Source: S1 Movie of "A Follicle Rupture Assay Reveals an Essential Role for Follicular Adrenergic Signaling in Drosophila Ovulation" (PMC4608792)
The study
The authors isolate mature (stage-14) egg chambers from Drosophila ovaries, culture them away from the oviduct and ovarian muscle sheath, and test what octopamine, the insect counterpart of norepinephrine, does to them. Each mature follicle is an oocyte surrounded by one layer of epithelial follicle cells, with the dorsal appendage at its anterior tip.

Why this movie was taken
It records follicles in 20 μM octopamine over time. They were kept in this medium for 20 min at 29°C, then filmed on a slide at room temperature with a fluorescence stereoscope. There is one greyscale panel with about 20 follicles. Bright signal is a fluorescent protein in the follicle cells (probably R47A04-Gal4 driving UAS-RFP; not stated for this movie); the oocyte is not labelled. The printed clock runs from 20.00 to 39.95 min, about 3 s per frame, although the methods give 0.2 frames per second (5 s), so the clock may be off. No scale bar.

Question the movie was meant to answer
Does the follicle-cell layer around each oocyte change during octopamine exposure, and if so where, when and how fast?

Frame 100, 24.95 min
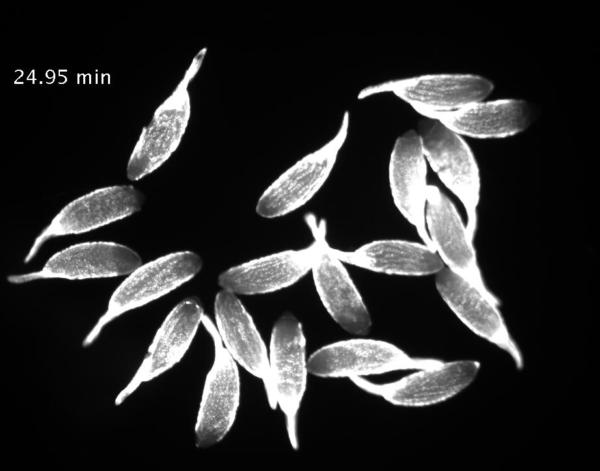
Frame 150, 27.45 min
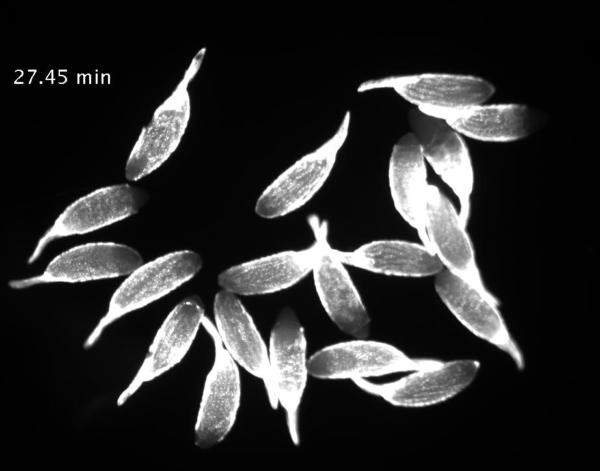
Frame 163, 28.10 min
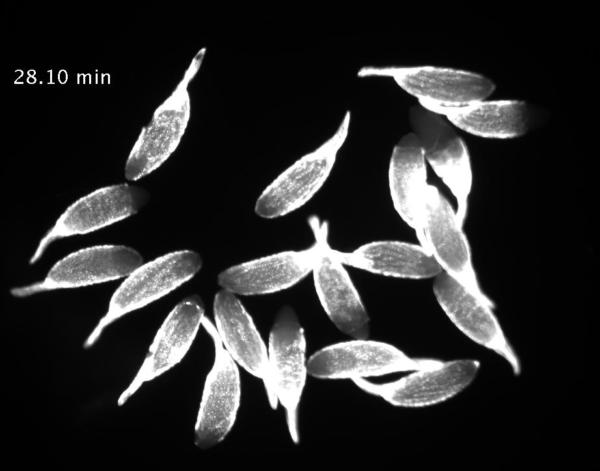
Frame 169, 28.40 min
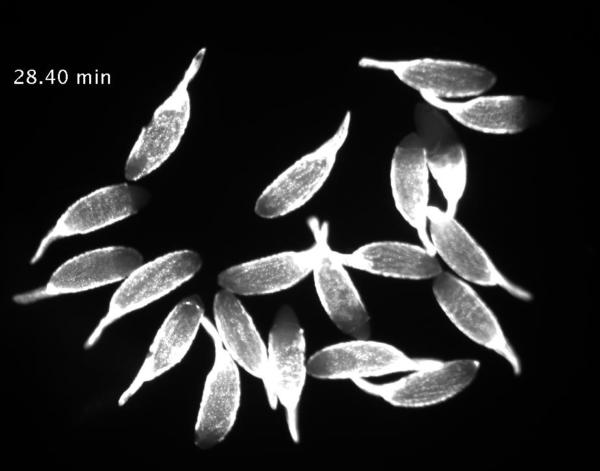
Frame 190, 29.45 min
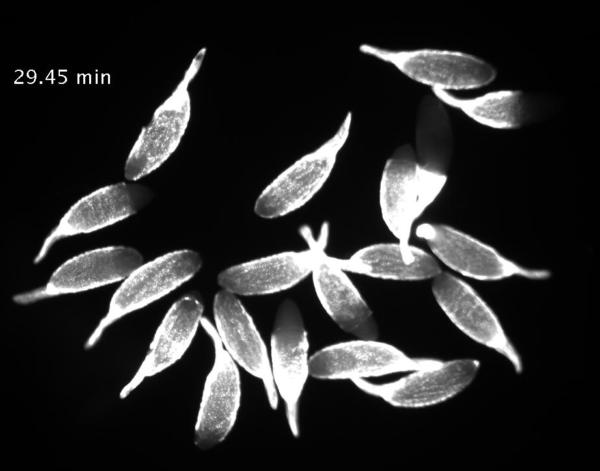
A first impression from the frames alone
A small posterior cap waits for minutes, then the layer retreats quickly, as if past a mechanical threshold. Seen: caps persist as a small fraction of egg length for one to more than five clock minutes. The rim then crosses most of the egg in roughly one to a few minutes, visibly accelerating in the edge follicle and the creased follicle's neighbour. Inference: besides a second biochemical signal, geometry could set the delay. A squeezing sleeve gains little expulsive force while its rim is still near the posterior taper, and gains more once the rim passes the widest part of the egg. Opening and expulsion would then be separable, and cap age would not predict when the egg comes out.

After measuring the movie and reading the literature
Egg coat peels slowly, then suddenly retracts
In five of seven fly egg chambers that ruptured in octopamine (the other two could not be timed), the cell layer crept off the back quarter of the egg and then pulled off most of the rest within a few minutes; the source paper already reports this slow-then-fast course, and the movie cannot show that egg shape or a mechanical threshold causes the switch.

No file here can test cause: there is no force, myosin or protease readout. What can be measured is how the cell layer leaves the egg.

A mature fly egg exits its follicle when the cells over its posterior end open and the rest of the epithelium draws back like a sleeve. The first reader saw a small bare cap linger before a fast retreat and proposed that the egg's taper sets the delay.

The slow-then-fast course is real in five of five follicles that can be timed, of seven that rupture. The creased follicle was already open and partly hidden, and its neighbour was jolted. The rim creeps at 1.1-2.7% of egg length per minute, then moves at 5-33% per minute. The change comes at 23-29% exposed and at frames 159-286, so follicles do it one by one.

It is already published. The text reports 'a very slow initial speed' and Fig 1F plots it with the same measure.

The geometric threshold is not established. Curves with no threshold, fitted the same way, also break at 26-29%, so a shared position proves little; delays are about as alike (mean 8.7 min, CV 23%, four follicles). In three follicles with both measures, rim area grows 1.3-1.6-fold while speed grows 5-, 27- and 5-fold, and acceleration starts before the widest part. Two of the five (C, F) accelerate no more sharply than a smooth runaway curve, so even a switch is uncertain.

A smaller result survived a harder control. During the slow phase, texture in the layer moves closer together along the axis in five of five follicles, by 2.0-5.2 px, against at most 1.8 px in still neighbours given deliberately wrong axes. One follicle (G, 2.0 px) is marginal, and untilting could add to C and E. This suggests that squeezing overlaps with opening, where the paper describes trimming first. Edge loss is not excluded: in one window of D the rim outran the nearest texture.

A single further follicle (H) keeps a small cap for about 24 minutes with no compaction beyond the control range, although its edge recedes about 5 px. So in this one case cap age did not predict exit. Trimmed follicles that wait are known in vivo.

The calcium movie shows no rupture in the frames sampled and S7 Fig none. A decisive test would separate cap size from cap age, by enlarging a young cap or restraining an old one, with a contractility reporter.

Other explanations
1. Taper-geometry threshold as proposed (15% as sole cause, 35% as contributor). For: breaks sit at 23-29% (CV 8%, n=5); H stays at or below 20 px exposed at every threshold and stalls. Against: noise-free curves without any threshold (exponential, logistic, 1/(T-t)) also give breaks at 26-29% in the same fit, so common position is largely a fitting effect. In the three follicles with both measures (D, E, F), width squared grows 1.3-1.6x from 20% to 40% of the axis while speed grows 5, 27 and 5x. Egg width at the break is already about 0.9 of maximum, before the widest part at about 40-60%.
2. Second biochemical step at a set time after opening (25%). For: delays are similar (mean 8.7 min, CV 23%, n=4). Against: no readout; position and time are confounded.
3. Friction or adhesion giving way (20%, overlaps 2). Could suit the sharp step and stalled H; untested.
4. Smooth self-acceleration with no switch (20%, overlaps the best explanation). Fast/slow ratios in C (4.6) and F (5.0) are no sharper than a smooth 1/(T-t) curve (5.2); D (9), G (12) and E (21) exceed it. All exceed exponential or logistic (1.6-2.2).
5. Tilt, focus or contact (5% for the whole effect). Present in A, B, C and partly E; D, F, G and Fig 1F do not depend on it.

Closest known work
PMC4608792 (source; passages, Fig 1, S7, S1 Table opened): nearest. Same follicles and same slow-then-fast curve. Left as possibly new: axial compaction of the layer during the slow phase (5 of 5) and one stalled cap (1 follicle).
PMC4335033 (opened, passages): in vivo, posterior cells are trimmed and the rest squeezed forward; trimmed follicles wait, up to six per unmated female. Makes a stalled cap unsurprising; no kinetics.
PMC11567896 (opened, passages): mouse follicle contraction, proposed threshold pressure, rapid egg release. Same idea, different geometry with fluid and smooth muscle.
PMC7755606 (opened, passages): follicle-wall contraction in frog and fish ovulation; no rim kinetics.
PMC5768419, PMC6065002, PMC8285897 (opened, passages): fly rupture genes and drugs; no rim kinetics in the passages returned.
PMC7239656 (search result only): Ftz-f1 and ovulation competence.

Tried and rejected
Common break position as proof of a threshold: rejected. Rim-area law as sole cause: rejected on size in D, E, F. Single-landmark displacement as proof of sliding: weakened, since a 2 px axis error gives an SD of 2.6 px in still follicles; replaced by landmark-to-landmark compaction, which is little affected. The earlier still-follicle control used fixed axes and was too easy (1.2 px or less per 60 frames in four non-rupturing follicles, 1.4 in H). First rim extraction failed and was redone; two robustness runs crashed and were rerun. Table rows could not be matched to follicles. No speed-versus-position comparison was possible in A or B.

